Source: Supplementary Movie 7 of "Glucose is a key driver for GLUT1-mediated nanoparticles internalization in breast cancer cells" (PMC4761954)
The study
The authors coat cobalt ferrite nanoparticles (about 27 nm) with glucose or its fluorescent analogue 2-NBDG, give them to two cultured human breast cancer lines, MDA-MB-231 (mesenchymal-like) and MCF7 (epithelial-like), compare uptake, and test local laser heating of cells carrying particles.

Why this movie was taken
It belongs to the laser heating tests. Cells given 2-NBDG-coated particles are irradiated with a continuous 1064 nm infrared laser focused through a 60X water objective on a spot of about 4 square µm where particles lie. The cell is probably MDA-MB-231; the text does not describe this movie individually. Single greyscale transmitted-light view, no colour marker. The paper says particles scatter the infrared light and that an infrared filter was used in recording. Printed labels give the clock (apparently min:s, 00:00 to about 05:08) and laser power (5 mW in the first frame, 15 mW in the last). Scale bar 10 µm.

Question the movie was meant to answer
Does a nanoparticle-treated cell change during infrared irradiation, and if so how, when and at what laser power?

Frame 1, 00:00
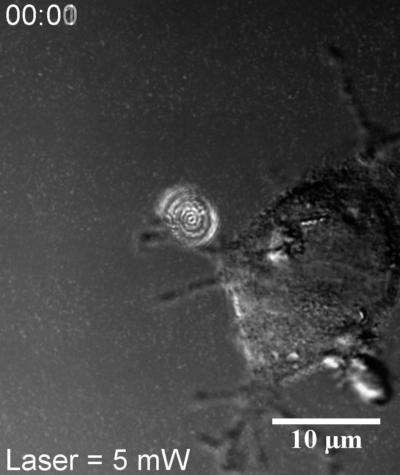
The system is a single cultured breast cancer cell, probably MDA-MB-231, attached to its substrate and exposed to glucose-analogue-coated cobalt ferrite particles. In such cells, a cortex of actin and myosin under the plasma membrane balances membrane tension and adhesion, while thin processes probe or tether to the substrate. Particles of this size generally enter by endocytosis and collect in vesicles, even when a sugar coat helps them bind; single ones cannot be resolved here. Cobalt ferrite absorbs some infrared light, so the experiment asks whether clustered particles heat their surroundings enough to disturb membrane, cortex or cytoplasm, and at what power.

At 5 mW the cell looks intact: its body is spread and granular, its margin is continuous without evident blebs, and several slender processes, either filopodia or retraction fibres, extend beyond it. The cell body already holds a refractile clump and, beside it, a short cleft-like streak; these may be particle aggregates, vesicles or debris, and contrast alone cannot separate them. The concentric rings lie over open substrate just outside the margin, next to a process, so they probably mark where the laser is focused, and the cell body is then not yet heated. One frame cannot show viability or motion, so this is the baseline for later change.

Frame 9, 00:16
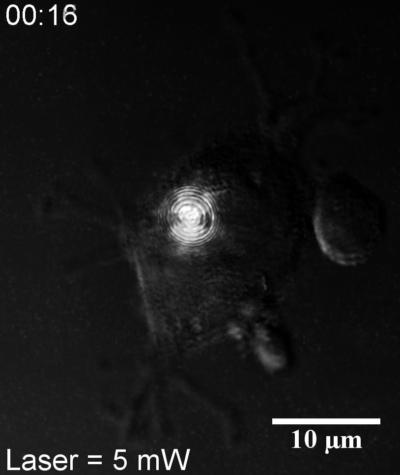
The cell shows no clear response to 5 mW yet. Its body, straight edge and slender processes shift together relative to the laser, keeping their arrangement, so the stage was moved and the cell did not migrate. The rings stay put while the cell passes beneath them, so they mark the laser spot, which has moved from just outside the cell onto its body.

The beam now falls on or beside the refractile clump that was present before any heating. Scattering there becomes much stronger, which fits a particle cluster on or inside the cell, though dense vesicles could also scatter. Brightness does not measure temperature. The darker surroundings probably reflect camera rescaling, not cytoplasmic change.

The large rounded body beside the cell came in from outside the view, so it is not a bleb formed here; it may be an existing bleb or a loose cell fragment. No new bleb or retraction is evident, suggesting that any heating has not visibly disrupted the cortex or adhesions.

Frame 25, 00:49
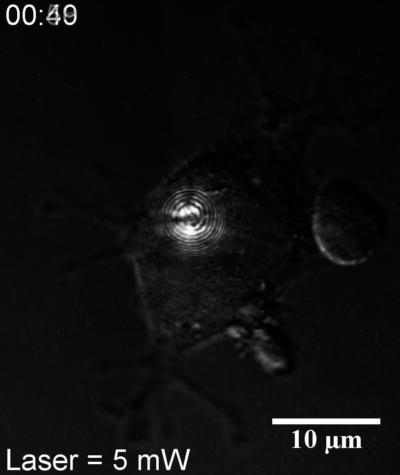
The cell tolerates about half a minute of 5 mW irradiation on its body without visible injury. The stage slides it by up to about 1 µm under the beam, but its body, processes and rounded neighbour move together to within about 0.1 µm, so cortical tension and substrate adhesion appear to hold. Heat spreads across a few micrometres within milliseconds, so any warming at the spot should have levelled off long ago. Either the temperature rise is too small to disrupt the membrane or cortex, or damage is building up without yet changing cell shape.

The rounded neighbouring body neither grows nor retracts. Blebs in other cells typically expand and retract within a minute or two, so an actively cycling bleb is now less likely, though a stalled bleb or a fragment remains possible.

Scattering at the spot weakens and then strengthens while cell detail also changes in sharpness, probably because focus and stage position shift which material lies in the beam. Particle movement in the beam could contribute, but this weakens my earlier use of scattering strength as evidence for a particle cluster.

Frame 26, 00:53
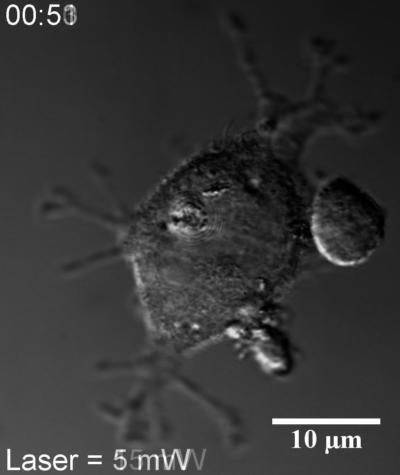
The cell keeps its shape as the laser power is being changed, so this is effectively the end of the 5 mW baseline. The power label is blending into a longer, two-digit value, probably 15 mW. The straight edge, branched processes and rounded neighbour hold their size and position, so cortex and adhesions still show no damage.

Scattering at the spot drops sharply while the whole cell becomes clearer, opposite to what more power alone would give. An infrared filter or exposure change is the likely reason, so spot brightness reports neither dose nor temperature. The return of cell detail supports reading the earlier darkness as a camera effect.

The cell surface is now readable: short fine projections, possibly filopodia or microvilli, fringe the upper margin. The cleft-like line beside the spot was already faintly present, so it did not open now. The rough patch within the spot could be clustered particles, vesicles or residual interference.

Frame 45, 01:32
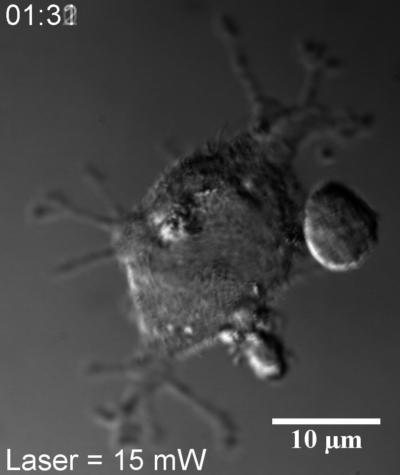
The cell meets its first clear local disruption about six seconds into 15 mW. A dark, sharp-rimmed sphere about 3.3 µm wide is present at the irradiated clump by 01:00, shrinks to about 2.5 µm by 01:06, and has collapsed by about 01:17 although the label still reads 15 mW. It is most likely a vapour or gas bubble made by strongly absorbing particles, although a fluid-filled vacuole cannot be excluded. Its appearance soon after the power step strengthens the case for an absorbing cluster there.

The whole cell body strains around the sphere. A refractile fold spreads toward the nearby margin, the taut edge bows outward by about 0.2 µm, and the rounded neighbour on the far side is pushed away by about 0.3 µm while the lower processes stay put. These displacements relax over roughly ten seconds after the collapse, as a viscoelastic cortex and cytoplasm would, so adhesions held.

The collapse comes as the stage shifts the cell by about 0.3 µm, so losing alignment with the absorber may have ended the heating; particle dispersal or a beam interruption could also explain it. The patch stays rearranged and more refractile through 01:32, suggesting lasting local change. Membrane rupture or death is not shown.

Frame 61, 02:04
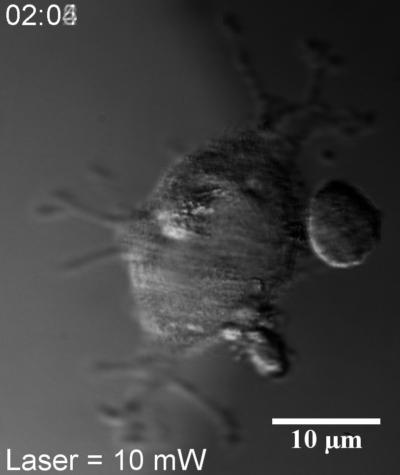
The irradiated patch goes through a second local disruption at 15 mW, and it follows the cell's return to the beam. From about 01:30 to 01:41 the stage holds the cell 1 µm or more off its earlier position, with only a dark, ring-like centre in the patch by 01:39-01:41. When the cell is brought back, a sharp-rimmed sphere about 3.3 µm wide is there by 01:43. It shrinks to a little over 2 µm by 01:48 and is gone by 01:50, with the label still at 15 mW. Vapour or gas around strongly absorbing material would behave this way, whereas a vacuole would be less likely to vanish and re-form at one site.

Absorber evidently survived the first sphere. This second collapse comes without any stage movement, so dispersal, settling or loss of contact of particles at the focus is plausible, although a beam interruption is not excluded.

The fold toward the taut edge, the edge's outward bowing and the slight displacement of the rounded neighbour return with the sphere and then mostly relax, so the cortex still recoils and the processes stay attached. The patch is left with coarser, more refractile granules, probably rearranged particles or damaged cytoplasm. By 02:04 power reads 10 mW and no sphere is evident, but blur and uneven illumination prevent judging a threshold or finer damage.

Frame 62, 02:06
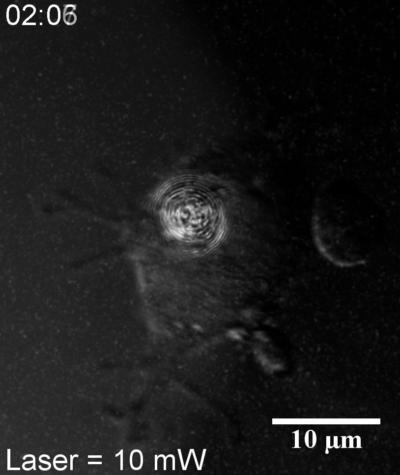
The cell shows no new disruption over these two seconds. The beam is evidently on the rearranged patch, since strong ringed scattering now covers it while the power label still reads 10 mW. Heat would re-establish around absorbing particles within milliseconds, but scattered light reports neither their temperature nor their uptake. Its sudden return, with the whole cell dimming, more likely reflects a filter or beam being switched than a cellular response. The blur at 02:04 therefore says little about whether the patch was being heated then.

The taut edge looks straight, without the outward bowing that accompanied both spheres, which argues weakly against another large bubble. The edge, the refractile clumps and the rounded neighbour all shift together by about half a micrometre, so the stage moved and the edge did not retract. Gross adhesion persists. The scattering hides the patch itself, so a small bubble, repair or further cytoplasmic damage cannot be judged, and 10 mW cannot yet be called safe.

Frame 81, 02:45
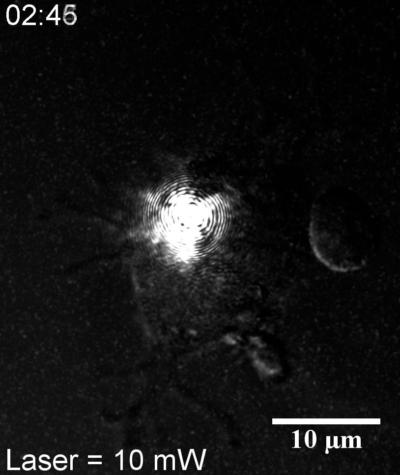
The cell shows no gross response to about 40 seconds at 10 mW, though glare now hides the irradiated patch. Around 02:18 the whole cell, its clumps and the rounded neighbour shift together and blur, then return almost to place by 02:33, so stage and focus were adjusted and the cell did not move itself.

Scattering begins to rise as the cell is brought back, with bright lobes extending beyond the rings into the adjoining cytoplasm. Better alignment of the beam with refractile material, probably including particles, would explain this. Yet the centre saturates between 02:33 and 02:39 while the cell stays nearly still, so finer focus, a camera change, or particles gathering in the beam are also possible. None of these measures heating.

The taut edge stays straight, and the processes and neighbour persist, so cortex and adhesions hold overall. No large sphere or outward bowing returns, which fits weaker heating than at 15 mW, but smaller bubbles or local damage could be hidden.

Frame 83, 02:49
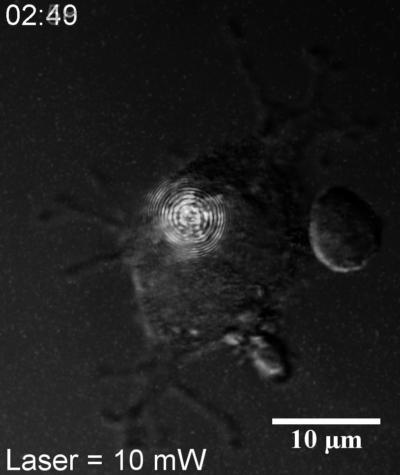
The cell comes through this stretch at 10 mW with no visible change in shape. The taut edge is still straight, the branched processes remain attached on all sides, and the rounded neighbour keeps its outline, so cortical tension and gross adhesion persist more than 40 seconds after power was lowered from 15 mW.

Scattering at the irradiated patch stays saturated until about 02:47, then falls abruptly by 02:49 as the whole cell becomes visible again. Because both change together while the cell stays still, a filter, exposure or beam adjustment is much likelier than particles dispersing or heating stopping. This also weakens my earlier suggestion that particles gathering in the beam produced the glare, without excluding it.

With less glare, no sharp-rimmed dark sphere like those at 15 mW can be seen at the patch. That fits heating too weak to sustain a large bubble, but the remaining rings still hide small bubbles, particle positions and any repair.

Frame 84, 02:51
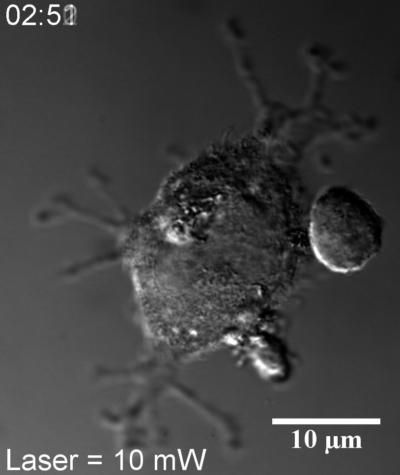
The cell now reveals the irradiated patch that glare had hidden, and it remains disrupted, with no large bubble at 10 mW. Scattering disappears as the whole cell brightens while the label stays at 10 mW, so an infrared filter or a beam interruption explains the change better than a cellular response.

The patch holds coarse refractile granules and dark gaps across about 6 µm. A small bright-rimmed body, about 2 µm wide, sits beside the beam centre on the side toward the taut edge. It could be a swollen vesicle, clumped particles with damaged cytoplasm or a small residual bubble; glare hid when it formed. The persistence of this coarse texture long after the spheres vanished favours lasting local damage over full elastic recovery.

Beyond the patch, the cytoplasm stays finely granular, the upper margin keeps its fine projections, and the processes remain attached without new blebs. Injury therefore looks confined, though membrane leakage and viability cannot be read.

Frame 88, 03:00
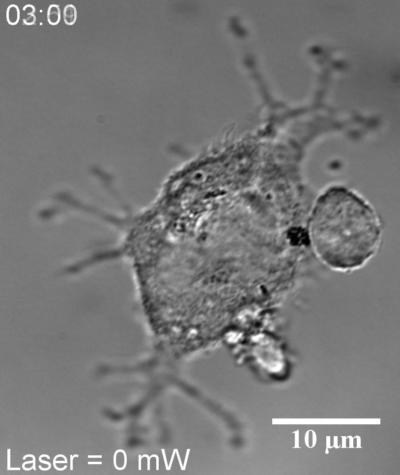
The cell enters a rest period as the label drops from 10 to 0 mW at about 02:55, and it shows no recoil, retraction or new bleb in these few seconds. Heat around the particles should dissipate within milliseconds, so the coarse granules still in the irradiated patch are a lasting rearrangement, not a feature maintained by the beam.

The optics apparently change from shadowed relief to ordinary brightfield, which makes light absorption easier to read. A compact, nearly black cluster about 2 µm wide, already faintly present between the cell and its rounded neighbour, now stands out as the best candidate for a particle aggregate. The patch contains only smaller dark grains and a streak, possibly residual particles, so its absorber may be scattered or sparse. The lower refractile clump stays mostly bright, making a dense particle aggregate less likely there.

I should correct my last note: the bright-rimmed body owed much of its rim to relief contrast, so a residual bubble is now unlikely.

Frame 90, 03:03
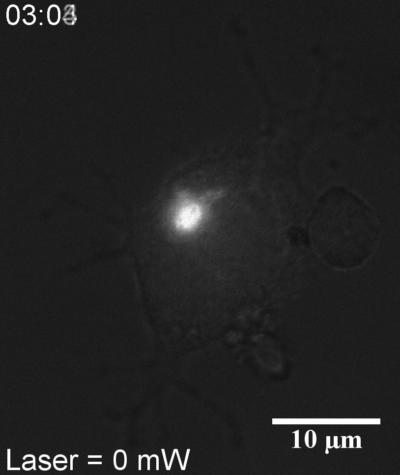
The irradiated patch emits or scatters a strong, compact glow although the label reads 0 mW, while the cell shows no detectable movement or shape change. The glow emerges as the transmitted light is dimmed, so an optical switch explains its timing better than a sudden cellular reaction. It lacks the laser's rings and follows the disrupted cytoplasm, with a core about 3 µm wide and a tail toward the dark streak. Fluorescence is therefore plausible, probably from 2-NBDG on particles in vesicles or cytoplasm, or from heat-altered, autofluorescent material. Residual laser scatter remains possible because no fluorescence channel is stated.

The nearly black cluster beside the rounded neighbour does not glow. If the whole field is being excited, this weakens my earlier choice of it as the best particle candidate, although dense ferrite could absorb or quench the dye. Without an image from before heating, uptake, particle release and heat damage cannot be separated.

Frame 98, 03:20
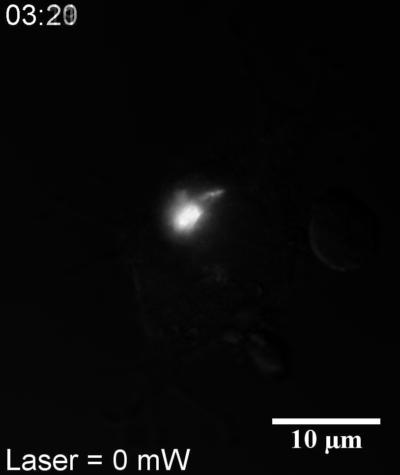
The heated patch holds its luminous material in place for about 17 seconds of labelled rest, even once the transmitted light is almost gone, so the material itself supplies the signal. A compact core and thin tail without laser rings make fluorescence likelier than residual scatter, probably from 2-NBDG on particles. Freely diffusing dye would spread through the cytoplasm within seconds, so the fluorophore is probably bound, in vesicles or trapped in coagulated material. Fine gaps within the core suggest several packed granules. The sharpening tail fits a focus change rather than transport, and core saturation prevents judging bleaching.

The cytoplasm also has a much fainter cluster about 6 µm from the core, outside the disrupted patch. It may be a few labelled vesicles or natural autofluorescence, so heating need not have created all the signal. The dark cluster beside the neighbour still does not glow, further weakening it as a particle candidate. The taut edge and neighbour reappear in place at 03:20, showing no gross collapse.

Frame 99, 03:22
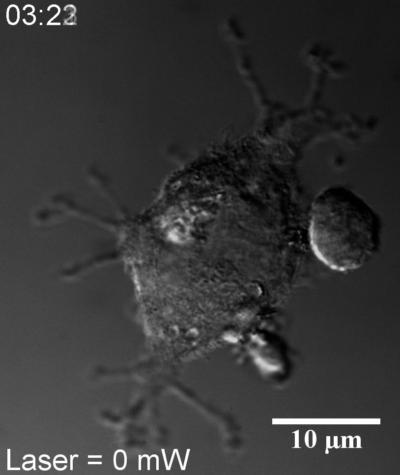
The cell remains attached and well shaped about 27 seconds into labelled rest, while its heated patch stays disordered. With transmitted relief contrast restored, the straight edge, branched processes and fine upper-margin projections are all in place, and no new bleb is evident. The loss of the strong glow therefore reflects the return to relief imaging rather than a cellular change.

The luminous material can now be placed in the cell: the core falls on the curled granules of the patch, and the tail follows a line of small granules leading away from it. That supports labelled particles or vesicles packed within heat-altered cytoplasm. The most refractile granule sits mostly to one side of the core, so refractility alone does not identify the labelled material.

The fainter cluster matches a slightly roughened spot in otherwise finely granular cytoplasm, compatible with a few vesicles. No resealing or renewed flow into the patch can be judged over two seconds, and neither viability nor membrane integrity is shown.

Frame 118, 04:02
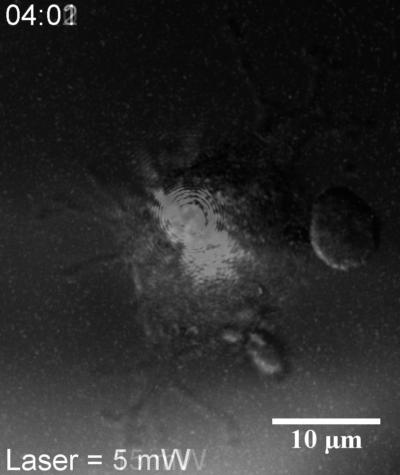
The heated patch responds again during a second climb from rest, and this time the response starts at 10 mW. Its curled granules hardly change at 5 mW. Within about five seconds of the step to 10 mW an irregular dark gap opens among them, forming at 03:45 and already over 1 µm wide at 03:47, before the label turns to 15 mW at about 03:49. At 15 mW the gap enlarges by about half in area by 03:56, then narrows by 03:59 with the label unchanged. Some absorber therefore survived, and no sharp threshold separates 10 from 15 mW in this already damaged patch, although the printed label could lag the true power slightly. The growth with power favours a heat-driven response.

The gap lacks the smooth, sharp rim of the earlier spheres, the taut edge does not bow, and the rounded neighbour is pushed away by only about 0.1 µm. A smaller vapour pocket confined by coagulated cytoplasm is plausible, as are displaced granules or regrouped particles. About 3 µm away, the nearest stretch of margin, once straight, now bulges around a rounded body about 2 µm wide. It may be a small bleb or a swollen vesicle pressing on the membrane, so injury may not be confined to the patch. The processes stay attached.

By 04:02 the label is changing from 15 to 5 mW and strong scattering covers the patch while the cell dims, probably a filter or illumination change, so the gap's fate is hidden.

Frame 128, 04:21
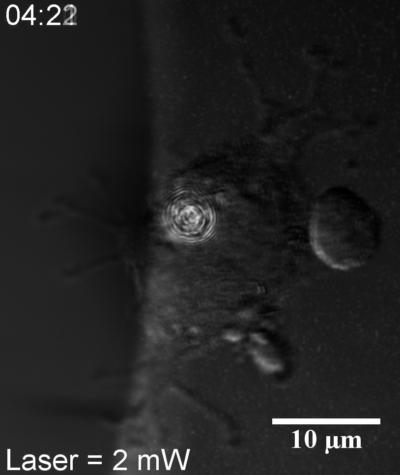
The cell shows no new gross response as power falls from 5 to 2 mW at about 04:07. Its taut edge stays straight, the branched processes and rounded neighbour hold position, and no further bleb is evident, so adhesion and overall shape survive the second 15 mW exposure. Whether the dark gap closed is hidden by scattering.

Scattering from the patch shrinks over the power step, from a saturated lobe reaching several micrometres into the adjoining cytoplasm to rings confined to the spot. With less light reaching the same scatterers, this needs no particle loss, and unlike the earlier abrupt changes it follows dose at least loosely. The speckle at the ring centre changes slightly through 04:18, perhaps from jostling granules or focus drift.

At 04:21 a straight-edged shadow crosses cell and background alike while the rings dim, probably a filter sliding in. This supports my earlier filter explanation for sudden scattering changes that occurred without cell movement.

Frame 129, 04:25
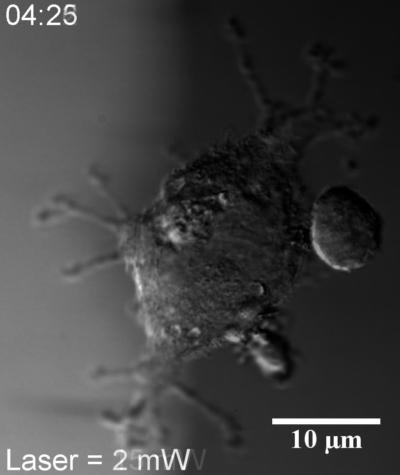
The cell comes out of the 2 mW step with its overall shape intact, and the heated patch is readable again for the first time since the second 15 mW exposure. The taut edge stays straight and the branched processes and fine upper-margin projections persist, so adhesions have tolerated repeated heating. The rounded swelling, about 2 µm wide, remains at the margin nearest the patch. It outlasts the heating, unlike the gap, so it is a lasting change such as a stalled bleb or swollen vesicle rather than a passive bulge around vapour.

The patch remains a roughly 5 µm tangle of coarse granules, with a refractile body on the side toward the taut edge. Only small dark spaces separate the granules, with no obvious gap like the one at 15 mW. A vapour pocket that collapsed as heating fell would fit, but granules settling back is also possible, and uneven shading could hide a shallow gap.

The laser rings vanish as the straight-edged shadow crosses the field, which strengthens the filter explanation and means that their loss does not show particle loss. The power label is already blending into a two-digit value, probably 15 mW, so this is effectively the baseline for another challenge.

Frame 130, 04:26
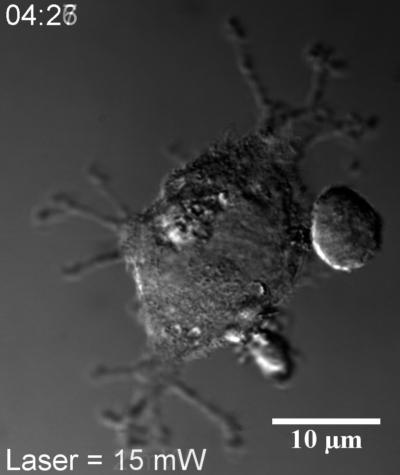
The cell shows no visible response in the first second or so of labelled 15 mW. Its taut edge stays straight, the branched processes and rounded neighbour hold position, and the granules of the heated patch keep the same arrangement. Now that the shading has cleared, the patch shows only small dark spaces between granules. This removes my caveat that uneven light could be hiding a sizeable gap, and supports the view that the gap from the second 15 mW exposure closed or collapsed.

Warming around absorbing particles should level off within milliseconds, so an undisturbed patch at this point could mean that the beam is not yet on or well aligned. Another possibility is that disruption needs a slower step, such as bubble nucleation or gradual weakening of the surrounding cytoplasm. The first sphere also took several seconds to appear after the power step, so one second is too short to conclude that the patch has become resistant or lost its absorber.

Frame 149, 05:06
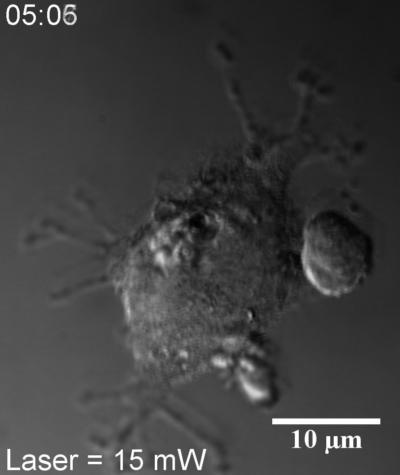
The heated patch is disrupted for a third time at 15 mW: an irregular dark gap is back by about 04:28, some two seconds after frame-scale quiet, and is largest near 04:33. The cell body strains with it, as a fold appears toward the taut edge and the rounded neighbour is pushed away by about 0.2 µm. The quiet first second therefore reflected a short delay or misaligned beam, not resistance or loss of absorber.

The gap follows the beam, not the cell. Twice, at 04:36-04:38 and 04:57, the stage carries the cell about 2 µm away and the gap is no longer distinct; it is plain again at the beam when the cell has been returned. By 05:06 the whole cell, clumps and neighbour have moved together by roughly 2.5 µm, and the dark cavity lies within 1 µm of the fixed beam, now over different granules nearer the upper margin, rounder and about 2 µm wide with a curved rim. Local heating of whatever absorber lies in the beam, with vapour formation or cytoplasmic displacement, explains this better than a passively carried hole, though motion blur and defocus weaken single frames.

The rounded swelling at the margin nearest the patch, about 2 µm wide, persists as a possible bleb or swollen vesicle. The taut edge and processes persist, so gross adhesion still holds.

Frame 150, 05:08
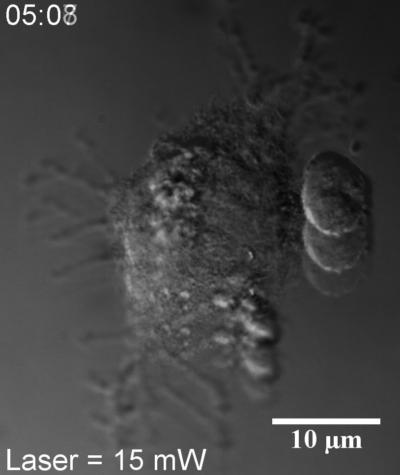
The cell makes no identifiable new response in these last two seconds, because the stage carries it and its rounded neighbour about 5-6 µm past the beam, toward the upper processes. The repeated outlines of the neighbour, refractile clumps and processes are blended successive positions, not fragmentation, blebbing or new growth.

The heated patch travels with the cell and keeps its coarse granules, but the round cavity seen at 05:06 is no longer distinct at the matching place in the clearest copy. A vapour pocket collapsing once its absorber left the beam would fit, though blending could also wash it out. The beam should now fall on finely granular cytoplasm, where no cavity is evident; sparse particles there, or too little time, could explain that.

Overall, 15 mW repeatedly produced local disruption with lasting disorder, and 10 mW was enough to open a smaller gap once the patch had been damaged, while 5 mW caused no clear cavity. Gross attachment persisted, but without an untreated cell in this movie, particle dependence is inferred, and eventual survival remains unknown.

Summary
A single attached breast cancer cell, probably MDA-MB-231, keeps its shape by balancing cortical tension against adhesion. Absorbing particles in a focused infrared beam could turn light into heat confined to micrometres. From about 00:10 to 00:53 the cell body tolerates 5 mW without visible injury. At 15 mW, dark spheres about 3.3 µm wide, probably vapour, are present at the irradiated clump by 01:00 and again by 01:43; each shrinks and is gone by about 01:17 and 01:50. The nearby edge bows outward and the rounded neighbour is pushed away by 0.2-0.3 µm, then both largely recoil over about ten seconds. At 10 mW (about 02:04-02:55) no large sphere is evident, although glare hides much of this period. Coarse, disordered granules persist during rest at 0 mW (from about 02:55), when the patch also shows a compact glow (03:03-03:20). In a second climb an irregular gap opens at 10 mW (03:45-03:47) and enlarges at 15 mW; another opens at 15 mW by about 04:28, and a rounder cavity lies at the beam at 05:06 as the stage moves. A rounded swelling about 2 µm wide develops at the nearest margin. The cell stays attached, with its processes in place, through 05:08.

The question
The movie answers this partly. The cell does change, locally and repeatedly, within a few seconds of a power step or of being brought back to the beam: spheres at 01:00-01:15 and 01:43-01:48, gaps at 03:45-03:59 and 04:28-05:02, and a cavity at 05:06. The gap stays at the fixed beam and becomes indistinct when the stage carries the cell about 2 µm away, which ties it to local heating. The frames at 02:51 and 03:00 show that the disorder outlasts the beam. The undamaged cell shows no cavity at 5 mW and large spheres at 15 mW, but the damaged patch already opens at 10 mW, so there is no single clean threshold. Glare, alignment changes and label timing limit the estimate. With no untreated cell here, temperature reading or viability marker, the movie cannot establish particle dependence, heating or death. In Supplementary Movie 8, another cell shows no cavity during more than 90 seconds labelled 15 mW, but its treatment is not known to me. Water alone warms by roughly 1-4 °C per 100 mW at 1064 nm (PMC5700206), so less than a degree here, and an added absorber is likely.

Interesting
1. The first 15 mW exposure makes smooth spheres that shrink; later ones mostly make irregular gaps. The first sphere collapses as the cell shifts 0.3 µm and the second appears when the cell returns to the beam, so alignment matters, but the second collapses with the cell still, so absorber may disperse. Coagulated cytoplasm may also confine vapour. Confidence in the difference is moderate, in the cause low. High-speed imaging with a temperature probe, at fixed alignment, in treated and untreated cells would test this.

2. The luminous core coincides with the site where cavities form, and its tail follows a streak visible before any heating; a fainter cluster lies about 6 µm away. This favours bound or vesicle-enclosed 2-NBDG on particles over heat-made autofluorescence, at least for the tail. Confidence is moderate. Fluorescence before and after heating, spectra, a lysosome marker and dye-free particles would separate these.

3. The cell body recoils after each sphere, yet the margin nearest the patch gains a lasting rounded swelling. It could be a stalled bleb where cortex detached or a swollen vesicle, and focus changes blur its onset (between about 02:00 and 03:50). Confidence is moderate that it is new, low for its nature and for an intact membrane. Propidium iodide, calcium and actin reporters, with hours of follow-up, would test this.

